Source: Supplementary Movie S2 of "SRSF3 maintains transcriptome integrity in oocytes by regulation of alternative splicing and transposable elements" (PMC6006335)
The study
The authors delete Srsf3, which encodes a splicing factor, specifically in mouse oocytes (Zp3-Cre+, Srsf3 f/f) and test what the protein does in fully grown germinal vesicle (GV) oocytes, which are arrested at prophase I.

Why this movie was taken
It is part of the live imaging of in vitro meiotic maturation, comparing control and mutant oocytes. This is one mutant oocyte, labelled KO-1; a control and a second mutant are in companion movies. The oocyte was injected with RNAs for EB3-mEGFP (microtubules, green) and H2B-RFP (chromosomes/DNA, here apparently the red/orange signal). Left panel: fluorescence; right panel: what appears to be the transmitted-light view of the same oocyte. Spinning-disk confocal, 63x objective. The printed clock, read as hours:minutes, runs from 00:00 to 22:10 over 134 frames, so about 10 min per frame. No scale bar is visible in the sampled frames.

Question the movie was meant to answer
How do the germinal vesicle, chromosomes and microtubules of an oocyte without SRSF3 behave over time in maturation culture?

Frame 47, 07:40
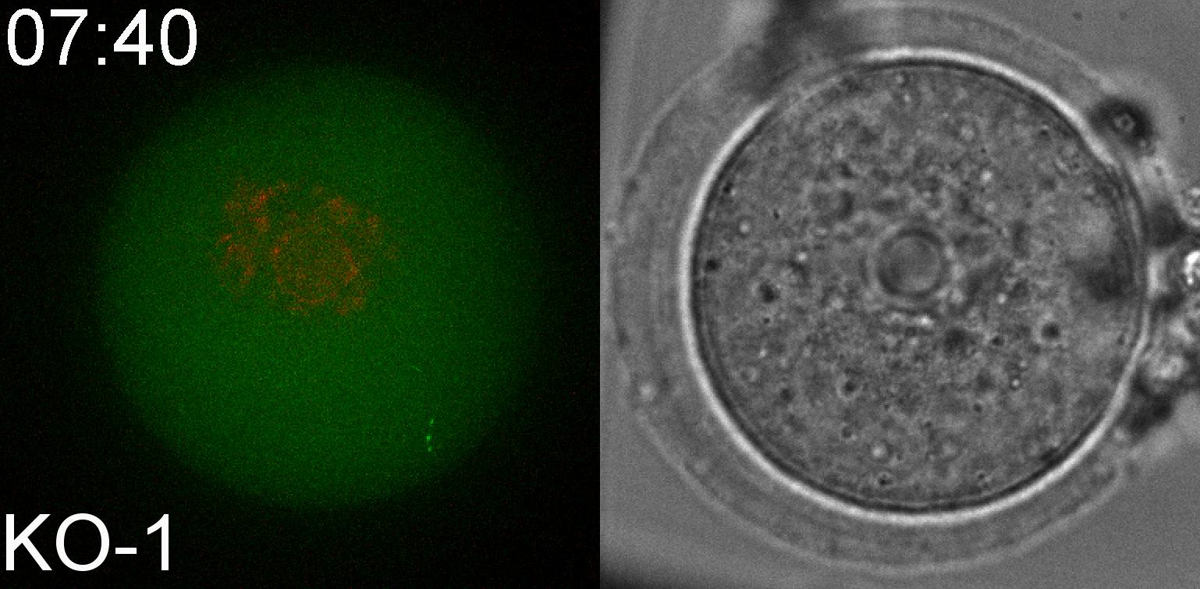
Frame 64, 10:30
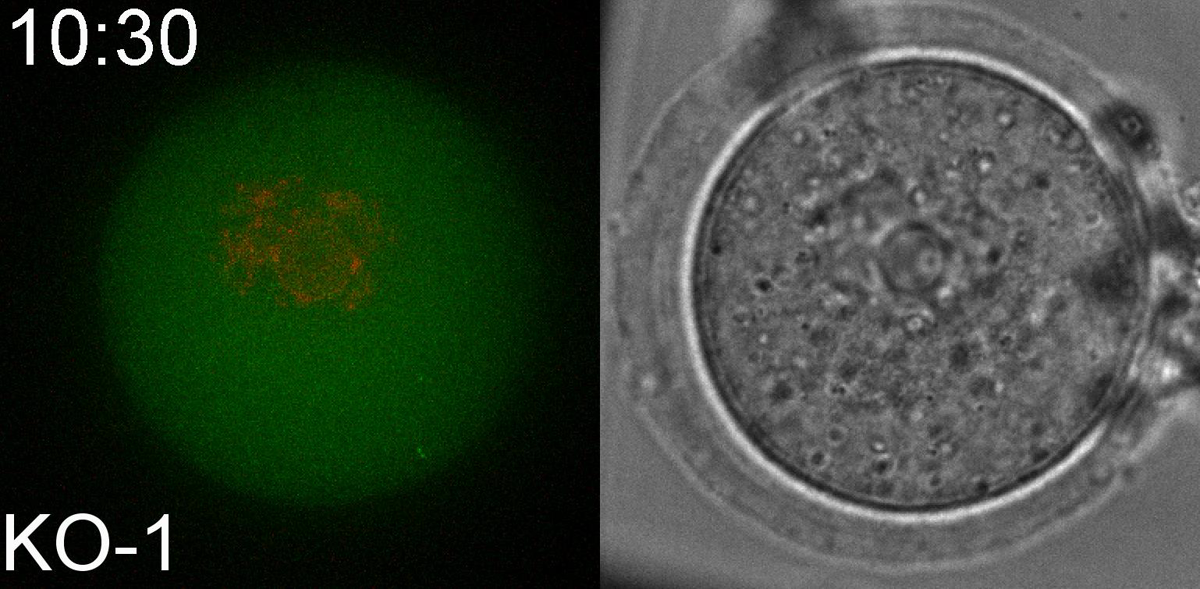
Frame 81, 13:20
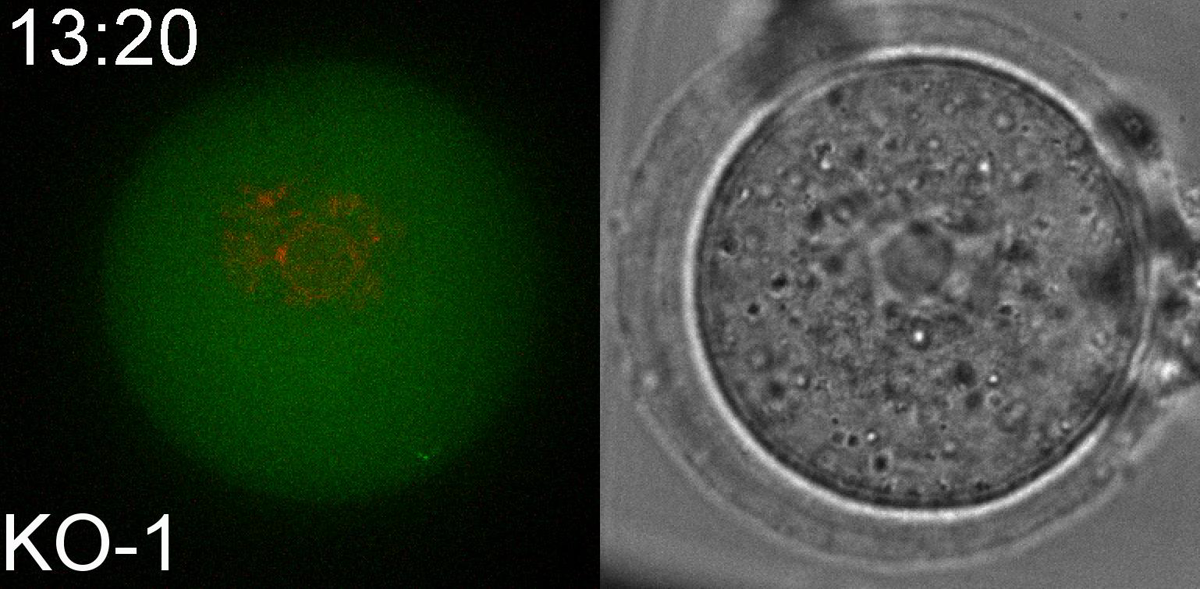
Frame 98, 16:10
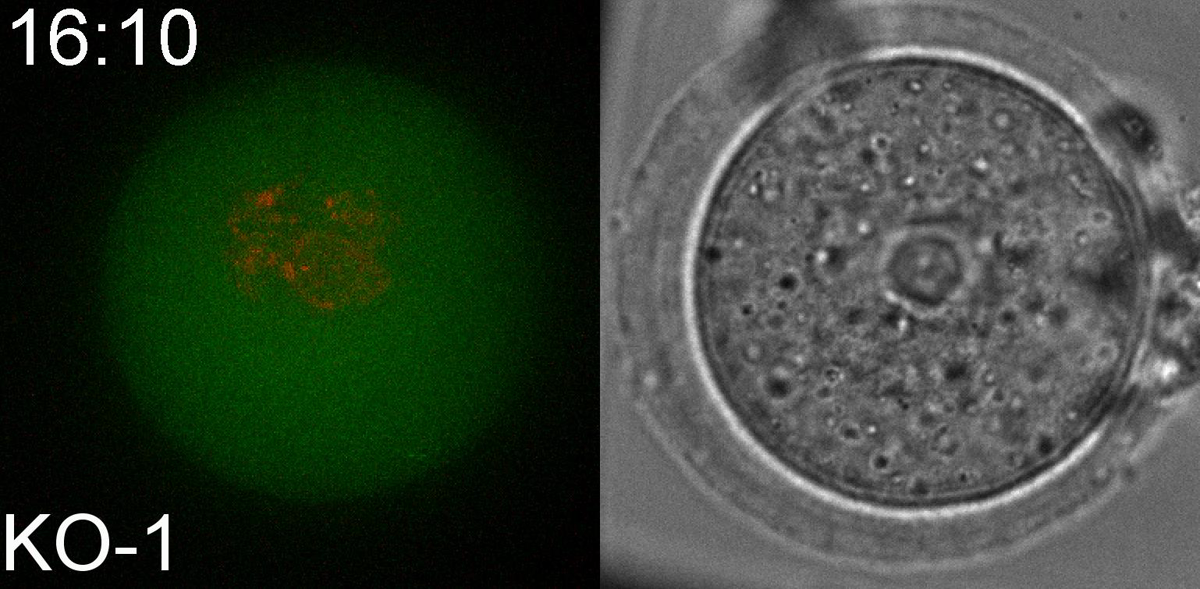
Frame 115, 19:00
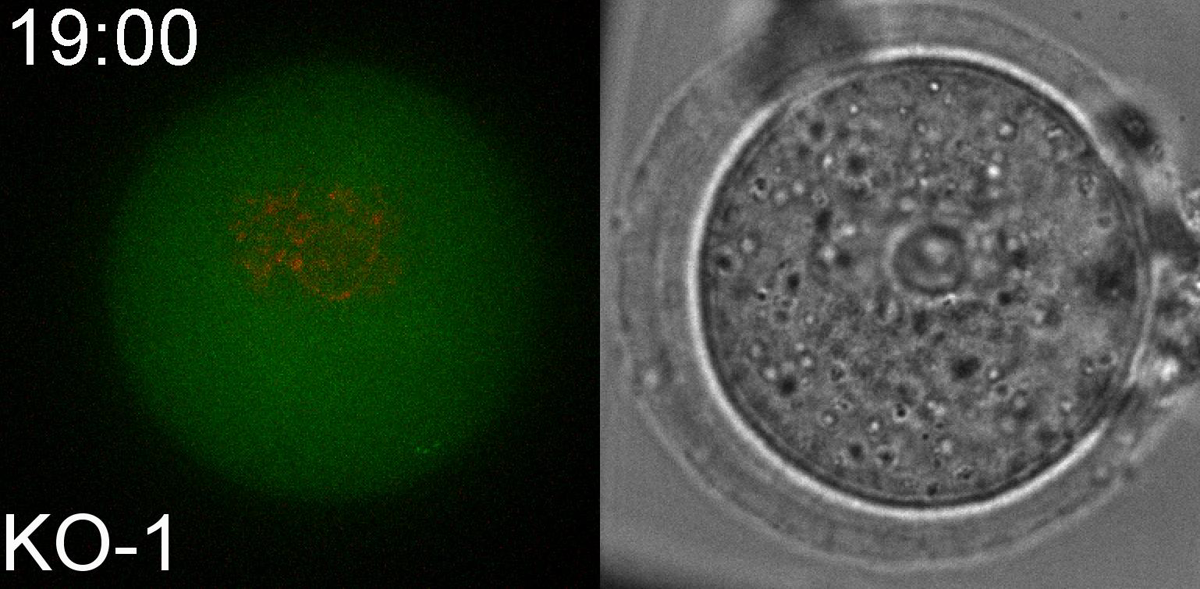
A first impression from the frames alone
A small body appears inside the nucleolus in two separate episodes, changes position, then vanishes. Seen: faint internal structure from about 08:40 becomes a round body near the nucleolar centre by about 10:00. It lies at the cumulus-facing edge at 10:30, is weak at 10:40, and is gone in later frames. A second episode starts at the edge by about 15:10 and reaches the middle by 16:10. It shows two spots at about 17:00, looks larger and brighter at 19:00 to 19:30, and is absent at 20:10 while the nucleolar rim stays clear. Known: nucleolar cavities or vacuoles occur in several cell types and can form, fuse and empty. Inference: repeated formation, merging and release of a nucleolar cavity would fit the sequence and would be unusual in a fully grown, supposedly compact nucleolus. A disturbed RNA or ribonucleoprotein load after loss of a splicing factor is one possible cause. A cytoplasmic vesicle passing above or below the nucleolus, or diffraction rings from defocus, would fit too, so confidence is low to moderate.

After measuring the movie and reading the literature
Bubble-like body wanders and vanishes within nucleolus outline
In one mouse egg cell stalled before division, a bubble-like body appears within the outline of the nucleolus, broadens and wanders there for more than four hours, and is gone by the next picture ten minutes later; whether it lies inside the nucleolus or just above or below it was not tested.

The deciding test, the depth of the body, cannot be run: each time point has one transmitted plane and no nucleolar, membrane or lipid marker. What follows concerns one oocyte of three.

The nucleolus of a fully grown mouse oocyte is normally described as compact and largely inactive. In this Srsf3-null oocyte, whose nucleus never breaks down, the first reader saw a small body come and go twice within its outline.

Seen, episode two: a spot at the right margin (frames 92-93) moves in, two spots show at 97-98, and one body then broadens and wanders until frame 119. Its contrast is 24-48 in 25 of 25 frames (95-119), against 14.6 +/- 3.6 in quiet frames. At frame 120 it is gone; internal variation falls from 13.9 to 5.4. Surroundings and sharpness are unchanged. Rim contrast dips, so a slight focus change is possible then, but it recovers by frame 124 without the body returning. 

Seen, episode one: a faint ring moves from centre to right side. Four of seven frames beat the 95% background level and two beat the quiet maximum. The reader's earlier frames 53-57 are noise. Comparable patches at frames 14-17, a correlation of body contrast with rim contrast (r 0.50), and a blob template that fails in many late frames all speak for caution.

Inferred: position inside the nucleolus. The body's extent is 12.9 px against about 3.3 px for nine long cytoplasmic tracks, yet it stays within 18.1 px of the centre. Free walks at 6-7 px steps do so in 3-7% of simulations, although 24% would at 4 px, and linking several spots could inflate the steps. About 1% of 220 cytoplasmic discs are occupied throughout. I favour an internal low-index cavity (0.6), with a vesicle above or below as the live rival (0.3); the control nucleolus carries a similar-looking dark body. Merging and release are not seen.

The event repeats clearly in 0 of 2 companion movies, and the control nucleolus lasts about three frames. A role for SRSF3 is untested; Npm2 mis-splicing is only a possible link.

The paper uses the movie for absent GVBD; Fig. 1c shows the first and last times only, and the supplement text has nothing on cavities. The nearest work opened describes plant nucleolar vacuoles, rarely visible in animal nucleoli, and liquid-like fusion of mouse nucleolus bodies. What would be new is a live time course in a mammalian oocyte nucleolus, from a single cell.

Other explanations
1. Cytoplasmic vesicle or droplet above or below the nucleolus: about 0.3 for episode 2, 0.5 for episode 1. For: droplets abound, the control nucleolus carries a similar-looking dark body, the episode-1 ring resembles a defocused droplet, both bodies are first or last seen at the right side, and a droplet can leave focus in 10 min. Against, episode 2 only: wide wandering that never crosses the rim. Not excluded. 
2. Solid inclusion, or nuclear-envelope or nucleoplasm fold pressed on the nucleolus: about 0.08. Contrast sign depends on z and does not settle it. 
3. Optical effect of the nucleolus or focus alone: about 0.02. Peak does correlate with rim contrast (r 0.50), but rim contrast and sharpness stay high in 124-134 with no body, and two spots and off-centre travel do not fit. 
4. Loss of SRSF3 as cause: untested (n = 1 oocyte, no matched control). Npm2 exon skipping is only a possible link; long culture, light damage or prolonged arrest would serve as well.

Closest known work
Nearest opened: PMC4209244, plant nucleolus review. Nucleolar vacuoles or cavities are bright, often circular, pass from many small to one large with rising activity, are thought to form when RNP export outpaces production, and are 'rarely visible in animal nucleoli'. Same: round bright cavity, small to large. Differs: plant, active nucleoli, not followed live. 
PMC6101414 (opened): mouse oocyte and zygote nucleolus bodies are liquid-like and fuse, with live EGFP-NPM2. Same organelle; fusion of whole bodies, no cavity in passages read. 
PMC8082495 (opened): live FBL-GFP in mouse GV oocytes; no cavity in passages read. 
PMC4927960, PMC10380668, PMC11503394, PMC11982682, all opened: mouse GV nucleolus or chromatin; no cavity passages found. 
PMC13228488 (opened): nucleolar layering in zebrafish and mouse oogenesis; no cavity dynamics in passages read. 
PMC5958304 (abstract only): plant nucleolar vacuoles. 
Left as new, if the body is inside: a live time course of one cavity in a mammalian oocyte nucleolus. Older work on vacuolated oocyte nucleoli, recalled but not checked, may already cover its existence.

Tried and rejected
First crops were off target. Blob peak failed to detect episode 1, so a ring template was chosen after seeing the images. Blob-template score and core frame-to-frame correlation do not separate all event frames from background. H2B and EB3 averages gave no depth test; a red spot within the nucleolus persists after frame 120. Nucleolar radius was not used because the expected change is below a pixel. Physical sizes are withheld: the Fig. 1c bar implies an implausibly large oocyte. KO-2 spots measured but near background. Two full cycles of filling, merging and release: rejected as a firm claim.

